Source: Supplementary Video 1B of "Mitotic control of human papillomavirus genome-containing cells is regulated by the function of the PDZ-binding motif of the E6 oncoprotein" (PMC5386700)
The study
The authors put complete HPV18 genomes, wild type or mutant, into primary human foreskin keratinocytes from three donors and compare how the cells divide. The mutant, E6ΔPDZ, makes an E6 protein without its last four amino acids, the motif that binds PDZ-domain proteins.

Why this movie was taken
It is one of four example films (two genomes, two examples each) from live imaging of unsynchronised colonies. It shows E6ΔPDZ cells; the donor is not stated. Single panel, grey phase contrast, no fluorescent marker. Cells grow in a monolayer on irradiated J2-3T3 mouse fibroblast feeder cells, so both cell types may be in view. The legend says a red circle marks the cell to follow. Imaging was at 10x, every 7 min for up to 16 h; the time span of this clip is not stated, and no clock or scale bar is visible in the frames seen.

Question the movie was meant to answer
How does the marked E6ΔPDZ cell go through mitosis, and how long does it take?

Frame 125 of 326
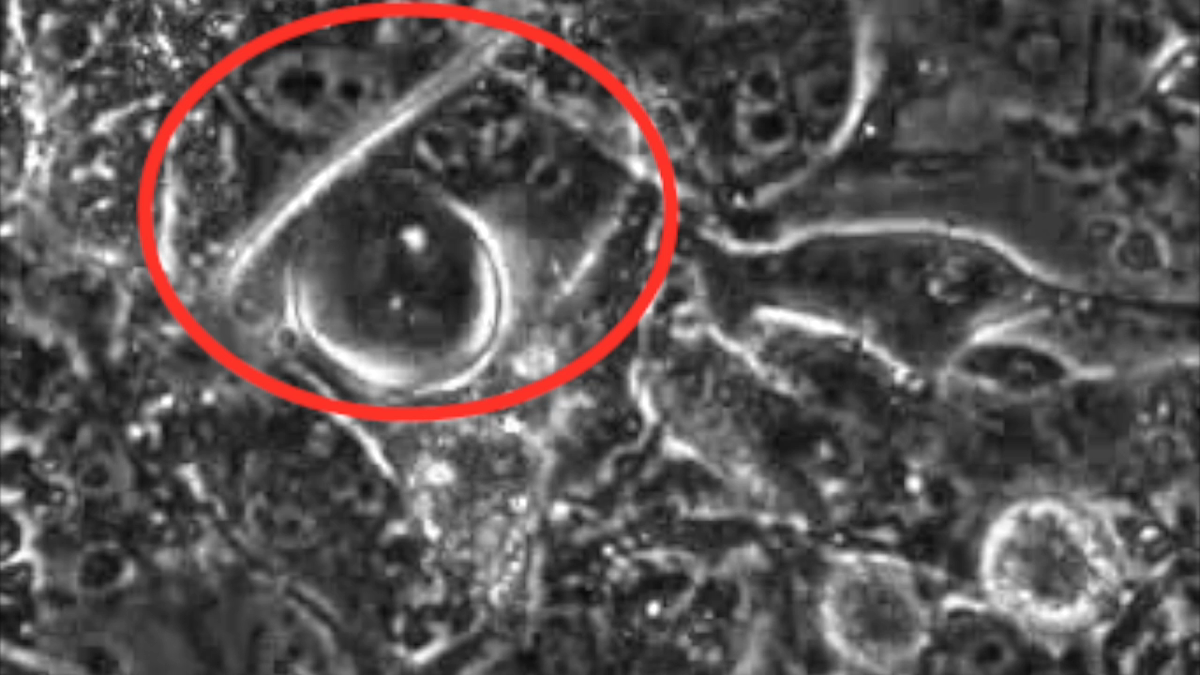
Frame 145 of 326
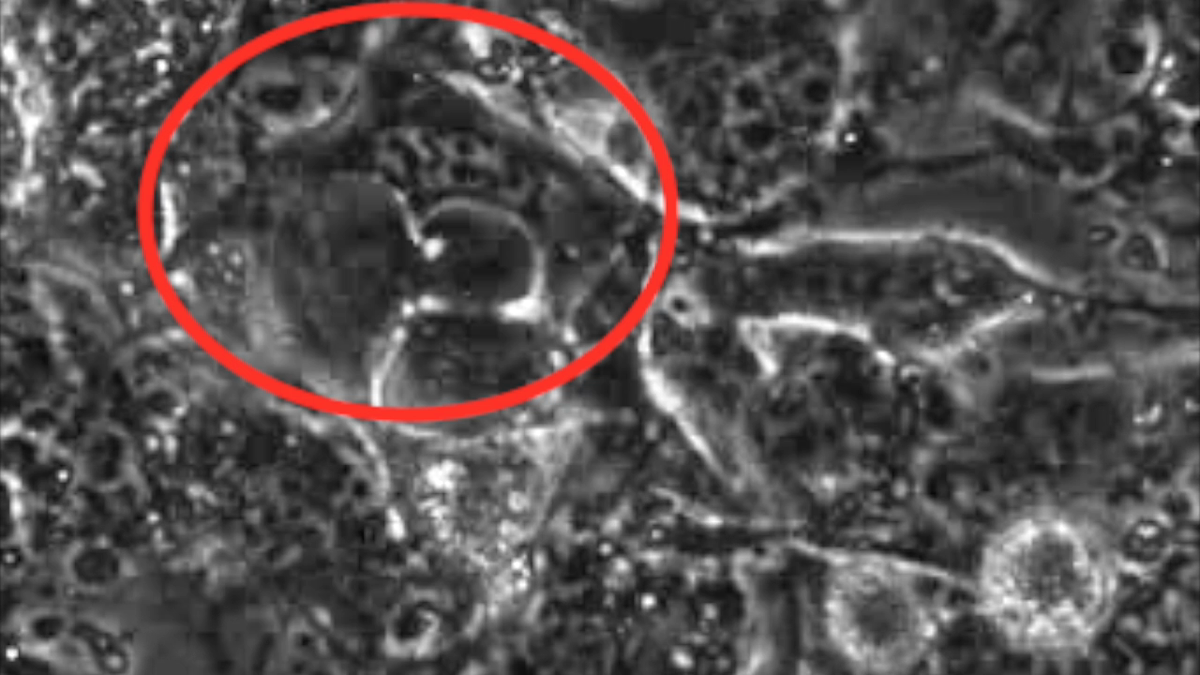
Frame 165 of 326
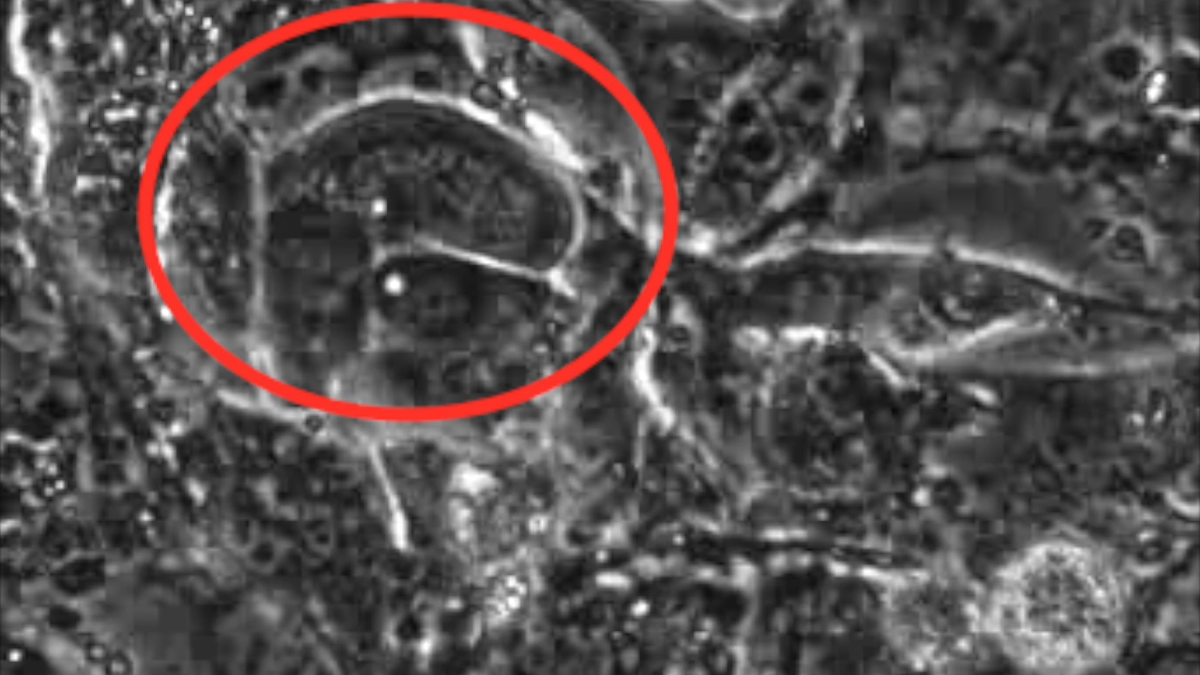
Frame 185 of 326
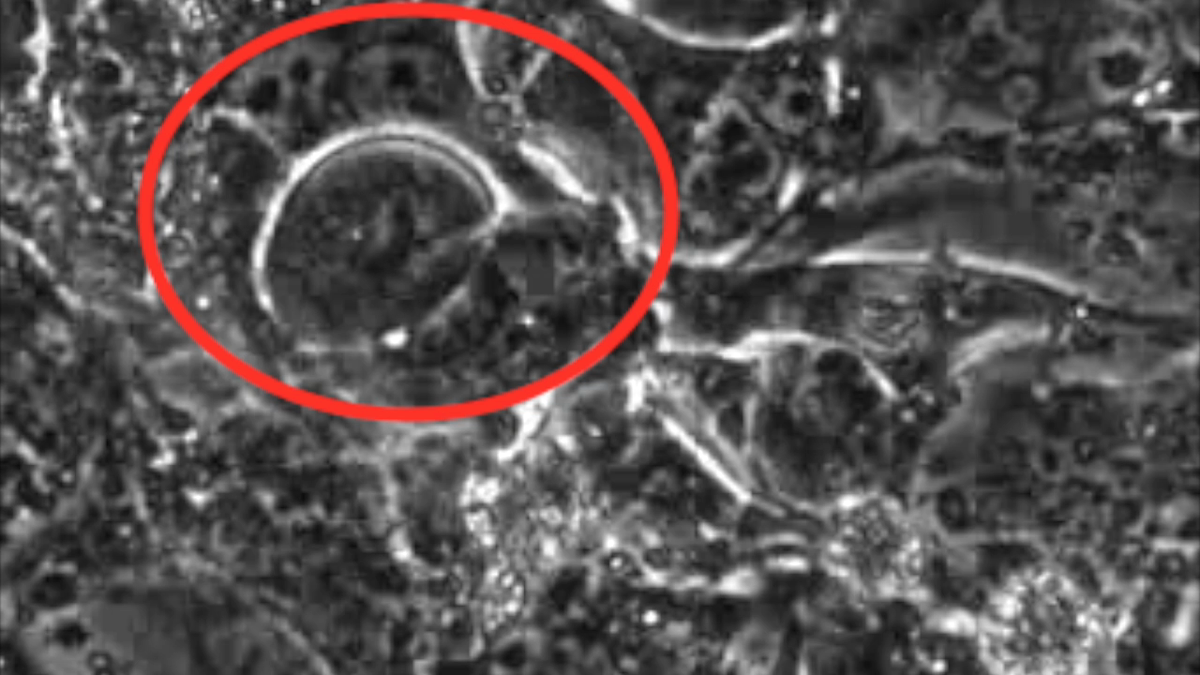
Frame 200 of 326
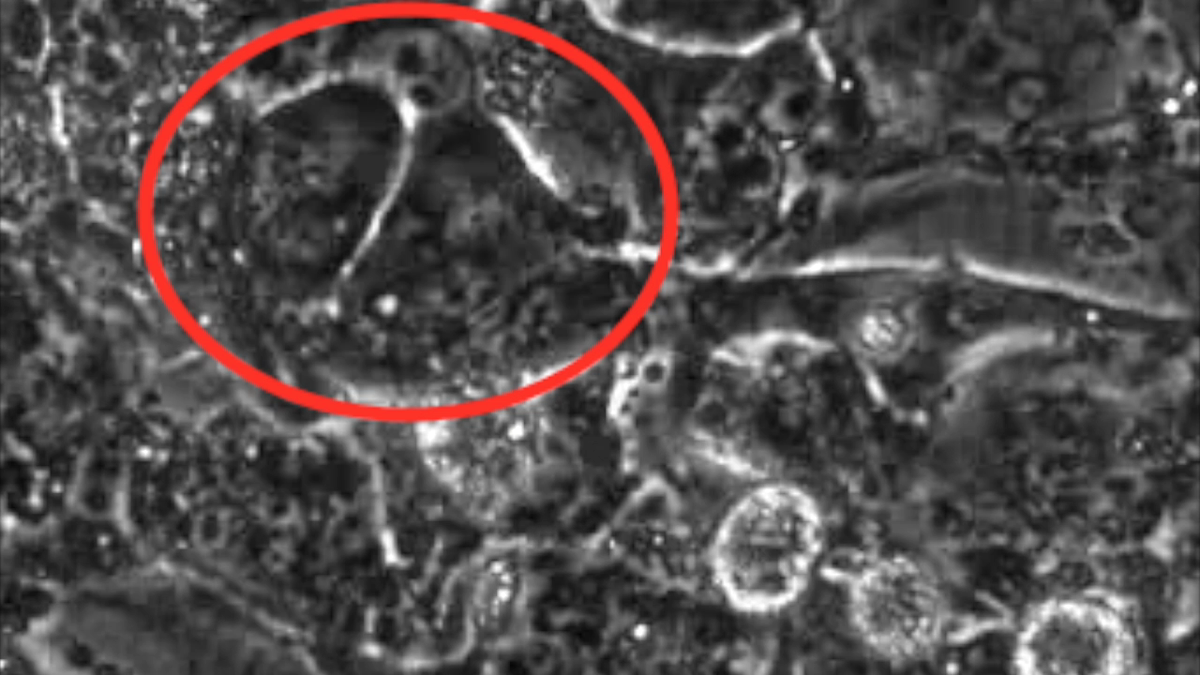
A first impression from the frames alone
The left lobe of the first division may have joined the neighbour just before that neighbour divided. Frames: no complete border separates the left lobe's area from the domed neighbour at 165-168, and by 177-185 the neighbour's smooth outline includes that area. A small bright granule lies inside the first cell at 131, possibly near its upper rim at 140, beside the dome-left lobe junction at 165, and inside the second mitotic cell at 177-196. If it is one granule, it is a natural tracer for cytoplasm passing between the cells. Inference: the left lobe may have fused with, or never fully separated from, the next dividing cell. It could equally have slid underneath. HPV16 E5 has been reported to promote cell fusion, and complete HPV18 genomes also carry E5.

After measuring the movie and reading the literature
Faint cell border lost; joining not shown
In one event, the faint border between a newborn virus-carrying skin cell and a neighbour rounding up to divide is lost from view over one or two 7-minute images, but the granule proposed as a tracer is most likely two different granules and the border was never much clearer than background texture, so joining of the two cells is not shown.

The missing tests come first: fusion needs two-colour membrane or cytoplasm labels and a nuclear marker, overlap needs optical sections, and a role for E5 needs cells without it. None can be done on one phase-contrast film. The evidence is 1 event in 1 movie; 0 of 4 other movies showed another in the frames sampled.

What is seen is modest. After the first, multipolar division, the left daughter has a faint curved upper rim at images 155-164. The neighbour domes at 165-169, and by 184-194 the lobe's area lies inside one rounded outline. Rim contrast falls from 36-58 at 160 and 32-55 at 165 to 10-29 in the clear columns at 170, so the measured loss follows doming by one image. A stricter line test went against a confident reading: even at its best the rim scored only at the 72nd percentile of random cell texture, while the dome's border with the other sister scored two to three times higher. What vanished was a weak line.

The proposed tracer fails, though not absolutely. The first cell's granule moves no more than 14 pixels per image and ends at the lower furrow. The second cell's spot traces back to the upper rim, and both are present at 144, 112 pixels apart. At 160-164 that spot is already outside the daughter's visible rim, on the neighbour's side. Its track is weak at 150-159.

Borders beside a dividing cell can dim without joining. In the one WT normal division checked, left-border contrast at mid-height fell from 78-90 to 17-18 and came back, with both cells visible. By line score the left border dipped mildly, and the lower one fell threefold and recovered only in part. A second control I had used, fading of the first round cell's own outline in this movie, did not hold up when measured and is withdrawn.

I favour optical loss with overlap, about 60%, as inference. Fusion or an open passage is about 22%: no later left-daughter nucleus was found and the tail seems to round with the cell. Size does not decide.

The paper prints these images in Fig. 2B, stopping at the dome, and does not describe joining in the passages read; Fig. 1 counts multinucleate cells only. E5-driven fusion is already proposed, and spontaneous fusion has been filmed in cancer cells.

Verdict: faint border lost from view; tracer most likely wrong; joining unproven and of low interest.

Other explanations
Fusion of the left daughter with the neighbour, or a passage left open, about 22%. For: the lobe area ends in one smooth outline, its tail seems to round with it, no later left-daughter nucleus found. Against: no content is seen to cross; the rim looks complete at 155-164, which speaks against an open passage. Missing tests: two-colour cytoplasm and membrane labels, a nuclear marker, E5 comparison. None can be run on this film.
The left lobe was partly the neighbour's own cytoplasm, about 12%. For: the upper-left rim is open or faint at 144 and the rim stays within texture. Against: smooth curved rim by eye at 155-164; Fig. 2B calls the division multipolar.
Ordinary displacement of the left daughter to the lower left, about 6%. For: a lower-left compartment and a ring near (300,285) at 230-235. Against: the ring's granule was earlier outside the round cell.
Compression or splice: blocks in the dark lobe limit detail; image sequence is regular and the outline change lasts several images.

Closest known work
PMC2949840 (opened passages; hypothesis paper) is nearest in biology: it argues that HPV16 E5 makes tetraploid cells by fusion rather than failed cytokinesis, citing Hu et al., not read. PMC6721694 (opened passages) is nearest in method: live imaging of cancer-cell pairs fusing, rare spontaneously (about 0.2-0.4%), more after heat, with multipolar divisions. PMC5386700 (source, opened): same images, no joining described. PMC9816111 (search abstract only): entosis-like process disturbing mitosis. Left as new, if real: a newborn daughter joining a non-sister neighbour as that neighbour enters mitosis. 1 possible case, unproven. Eight searches or fewer found no paper on it.

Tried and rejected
Granule as tracer: A and B coexist at 144, 112 px apart; a long jump by A is unlikely, not excluded, and B is weak at 150-159. Line test for the rim: did not beat random texture. First cell's own outline as an in-movie fading control: dropped. Area as a sign of added volume: not discriminating. Nucleus count after the second division: undecidable. Ring near (300,285) as the missing nucleus: not accepted. Other movies: 0 of 4 similar in sampled frames, S1A, S1C and S2 only coarsely.

